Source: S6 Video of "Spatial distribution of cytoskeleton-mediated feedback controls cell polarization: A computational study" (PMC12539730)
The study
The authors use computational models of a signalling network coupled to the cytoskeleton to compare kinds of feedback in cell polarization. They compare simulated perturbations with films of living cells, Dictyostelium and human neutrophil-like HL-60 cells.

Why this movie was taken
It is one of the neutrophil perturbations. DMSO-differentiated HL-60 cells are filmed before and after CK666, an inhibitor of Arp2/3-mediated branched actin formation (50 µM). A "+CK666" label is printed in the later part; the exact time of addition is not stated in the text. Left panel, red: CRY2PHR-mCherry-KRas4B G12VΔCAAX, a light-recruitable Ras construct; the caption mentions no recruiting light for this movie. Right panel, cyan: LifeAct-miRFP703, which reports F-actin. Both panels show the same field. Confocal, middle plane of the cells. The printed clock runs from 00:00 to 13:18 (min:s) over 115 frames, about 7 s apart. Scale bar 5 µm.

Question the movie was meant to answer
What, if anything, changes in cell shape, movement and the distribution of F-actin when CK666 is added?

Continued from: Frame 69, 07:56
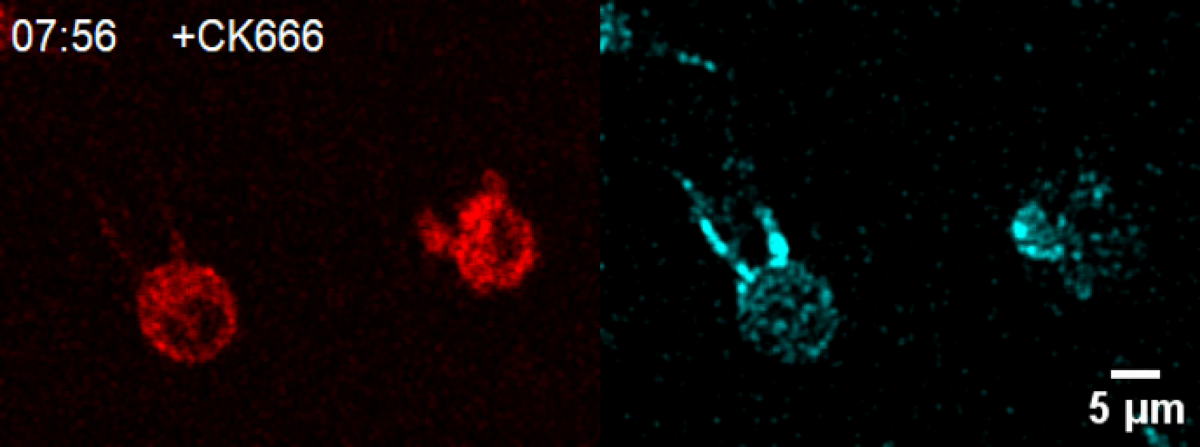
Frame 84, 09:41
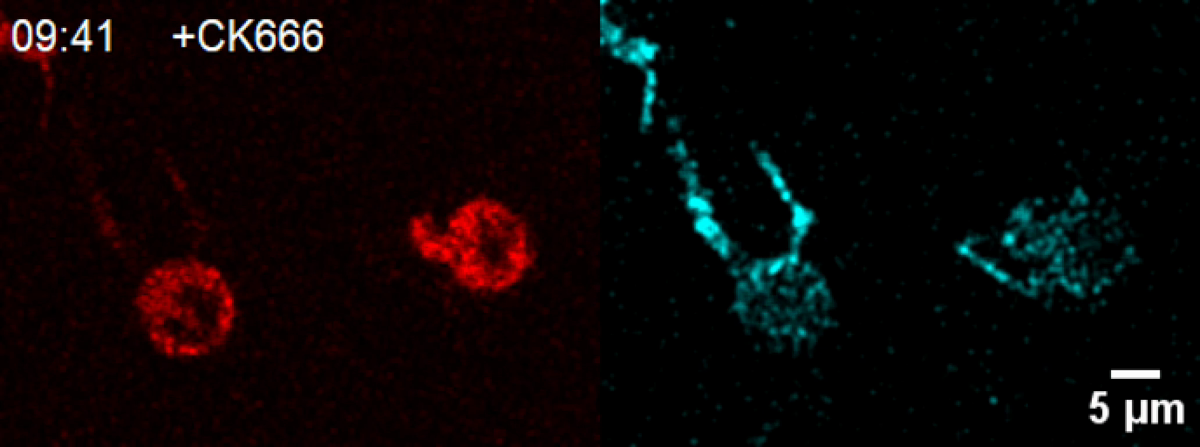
With CK666 present, both cells keep making F-actin processes without crawling. The larger cell stays round and in place, its F-actin still biased to the former rear. One process there lengthens several µm by 08:31, loses visible length by 08:52, then bends sharply outward at a dense actin node by 09:06. Its companion extends about 4 to 5 µm, mostly after 09:06. These are probably flexible, unbranched bundles; buckling or a myosin-driven pull could create the bend, and tilting may alter their apparent length. A third cell at the field's edge sends a similar process several µm toward the companion, but contact isn't resolved.

The neighbour absorbs its pinched knob by about 09:06 and rounds up, though its blunt lobe persists. The lobe's F-actin band fades by 08:52 to 09:06, so it did not mature into a front. By 09:41 a thin actin strand from its flank reaches about 5 µm beyond the lobe with no visible Ras construct, resembling a filopodium.

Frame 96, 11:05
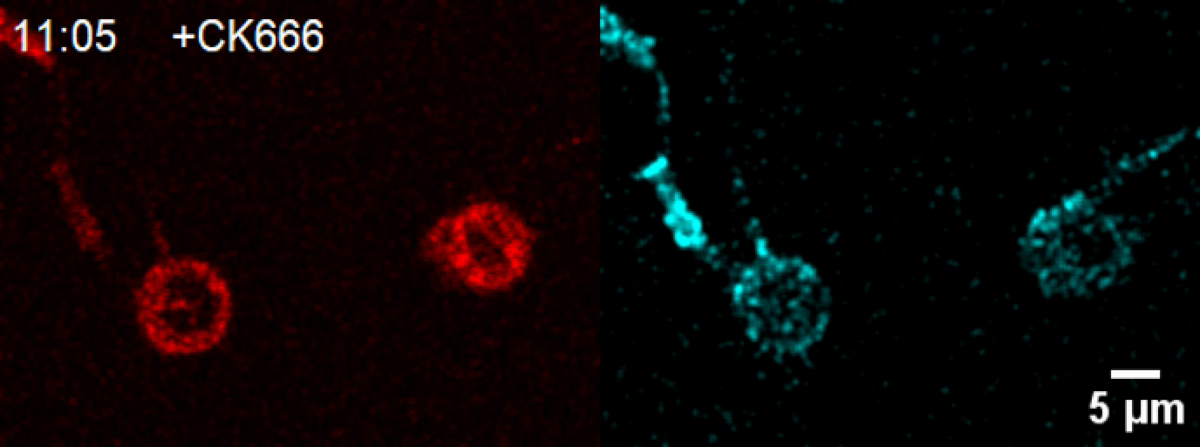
With CK666 still present, both cells keep remodelling long, slender F-actin processes, yet neither rebuilds a broad front or crawls. The larger cell's longest process forms a nearly continuous LifeAct track with the third cell's process from about 10:02 to 10:37. This suggests contact, though overlap isn't excluded. It then becomes a thick segment near the round body with a bright, blunt outer end and only faint links on either side. From 10:51 LifeAct runs along the two edges of this segment around a paler core, and the Ras construct fills it, so it looks like a swollen, actin-lined tube rather than a solid bundle. Cytoplasm trapped between two pinched necks could swell it. HL-60 cells given CK-666 in collagen also form long tubular protrusions (PMC5614560). The bent process loses its node by 09:55, is only a basal clump at 10:09, then reappears straighter and fades again.

On the former front side, an actin-dense strand over 10 µm long, carrying some Ras construct, swings beside the cell until 10:37, fades over the next 14 s and is gone by 11:05. Such speed suggests movement through the focal plane, and its parent cell is uncertain.

The neighbour's flank filament disappears by 10:09. Its blunt lobe shortens into the body after 10:37, probably under cortical tension, while another long strand appears on the opposite side.

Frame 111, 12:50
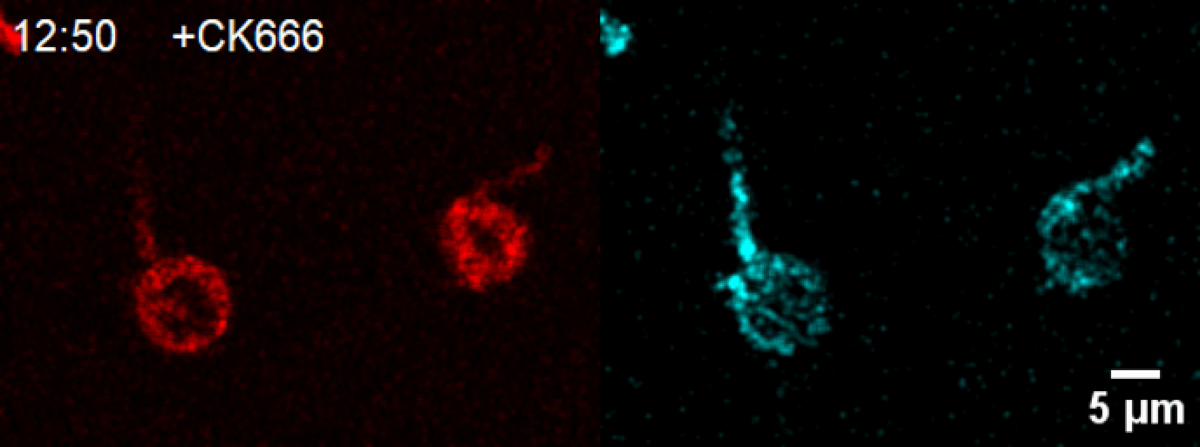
With CK666 present, both round cells stay in place without a broad front, while their processes are lost, shortened or refilled with F-actin. The larger cell's link to the third cell breaks by 11:26, and the third cell's process draws back toward the field edge. The freed tube keeps its paler core and some Ras construct, swings sideways by 11:54, shrinks to a broad, bright clump by 12:08 and is gone by 12:15, leaving an actin-rich stub. Release from tension could free it to pivot; retraction, detachment or tilting along the line of sight could then remove it. Weak attachment to the surface would make such swings easy, and loss of Arp2/3 activity strongly reduced HL-60 adhesion to fibronectin-coated glass in other work (PMC5614560).

The larger cell's other process, previously faint and beaded, gains dense F-actin over about 8 µm from its base, mostly after 12:15. Unbranched assembly probably reinforces an existing process, though tilting into focus could contribute.

The neighbour's blunt lobe is absorbed by 11:26. Its long strand, which had reached the edge of the field at 11:05, bends, shortens from at least 12 to about 8 µm and thickens with visible Ras construct, suggesting retraction.

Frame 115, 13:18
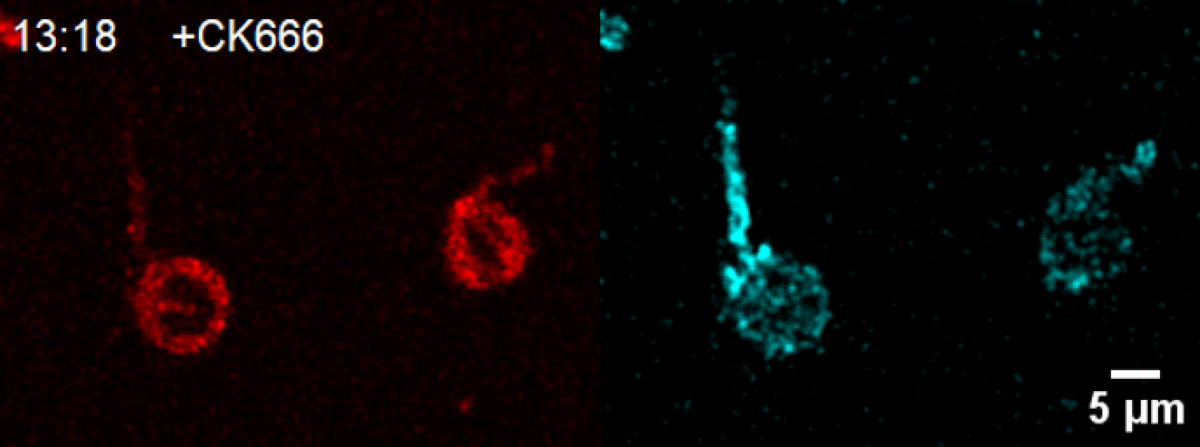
With CK666 present, the larger cell ends the movie round and stationary, still loading F-actin into one process at its former rear. The dense LifeAct segment reaches roughly 4 to 5 µm farther out than at 12:50. Most of this appears between 13:04 and 13:11, when about 7 µm of the existing faint process becomes dense at once. That is about 1 µm/s, so assembly from the base is an unlikely sole cause; tilting into the confocal plane, or assembly along the whole length, fits better. Ras construct lies along it and LifeAct shows a paler core near the base, so this process too may be an actin-lined tube. The old stub's actin persists beside the base.

The neighbour's process keeps its length and Ras construct but loses F-actin along its shaft, retaining a tip clump, so the retraction I suggested has paused.

Overall, broad fronts and crawling give way to round cells with slender, dynamic actin processes. F-actin assembly and asymmetry therefore outlast sustained migration, consistent with Arp2/3 loss, though slowing before the label, the break in the recording just before it and the lack of washout limit attribution.

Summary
Neutrophil-like cells crawl by assembling branched F-actin at a front, through Arp2/3, while myosin probably contracts the rear. Before the label, the larger cell crawls at about 8 µm/min behind a LifeAct-rich cap (00:00–00:28), loses the cap by 00:42 and rebuilds it by 00:56, by which time it has slowed. Its neighbour shifts F-actin between competing protrusions. Between 00:56 and 01:03 both cells and the field jump abruptly, probably a disturbance or pause when liquid was added, and the CK666 label appears at 01:10. Both outlines then become far quieter. The larger cell's frontal F-actin runs down, its broad front is gone by 03:51, and its densest F-actin fills processes at the former rear. The neck is drawn in and the body is nearly spherical by about 06:04. It then stays in place while slender processes extend, swing, fade and refill to 13:18. The neighbour rounds more slowly, after forming a blunt lobe that is absorbed by 11:26. Loss of branching probably leaves cortical tension unopposed, while formin- or Ena/VASP-built actin may sustain the processes. The Ras construct stays cytoplasmic, so it reports cell shape, not Ras activity.

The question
After CK666, both cells round up and neither sustains a broad front or crawls. F-actin isn't abolished: it leaves the frontal cap, is held mostly in slender processes at the larger cell's former rear, and stays asymmetric. Compare 00:00 and 00:56 with 03:51, 07:56 and 13:18. In the study's latrunculin B film, by contrast, cells also round but LifeAct spreads almost evenly and most processes shrink or break up. Other work reports filopodia-like (PMC9033267) or long tubular (PMC5614560) protrusions and weaker adhesion in CK-666-treated HL-60 cells, which fits the swinging processes here.

The movie answers partly. The loss of front and movement is clear, but its cause is less so: the baseline is only about a minute, the larger cell had already slowed, and the recording is discontinuous just before the label, so the response's onset cannot be timed. Rear processes rich in F-actin also occur in untreated cells in the study's other films, so their presence is not by itself a drug effect. There are two main cells, no vehicle control or washout, and one confocal plane, which misses processes that tilt away.

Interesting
1. The larger cell's former rear repeatedly fills processes with F-actin (03:02–13:18), even after rounding. Untreated cells have such tails too, so CK666 may unmask or feed an existing rear structure rather than create one. A persistent site rich in RhoA and formin could direct it. The location is clear, the mechanism a guess. Test: count rear processes and their F-actin before and after CK666 or vehicle in many cells, then add a formin inhibitor.

2. Some processes are actin-lined and hold Ras construct around a paler LifeAct core (10:51–11:26, 13:18), while an earlier rod loses its Ras construct as it thins (05:36–06:11). Tubes and narrow bundles may interconvert as cytoplasm moves in and out. Confidence is moderate for the tube, low for the conversion. Test: fast volumetric imaging with a membrane marker, then electron microscopy.

3. The neighbour's stub fills with cytoplasm and gains an F-actin rim by 07:42, which fades by 09:06 without becoming a front. It could be a bleb rebuilding its cortex, so pressure-driven protrusion may persist without supporting crawling. Confidence is moderate to low. Test: membrane and myosin imaging with blebbistatin, or confinement to see whether such lobes can drive movement.

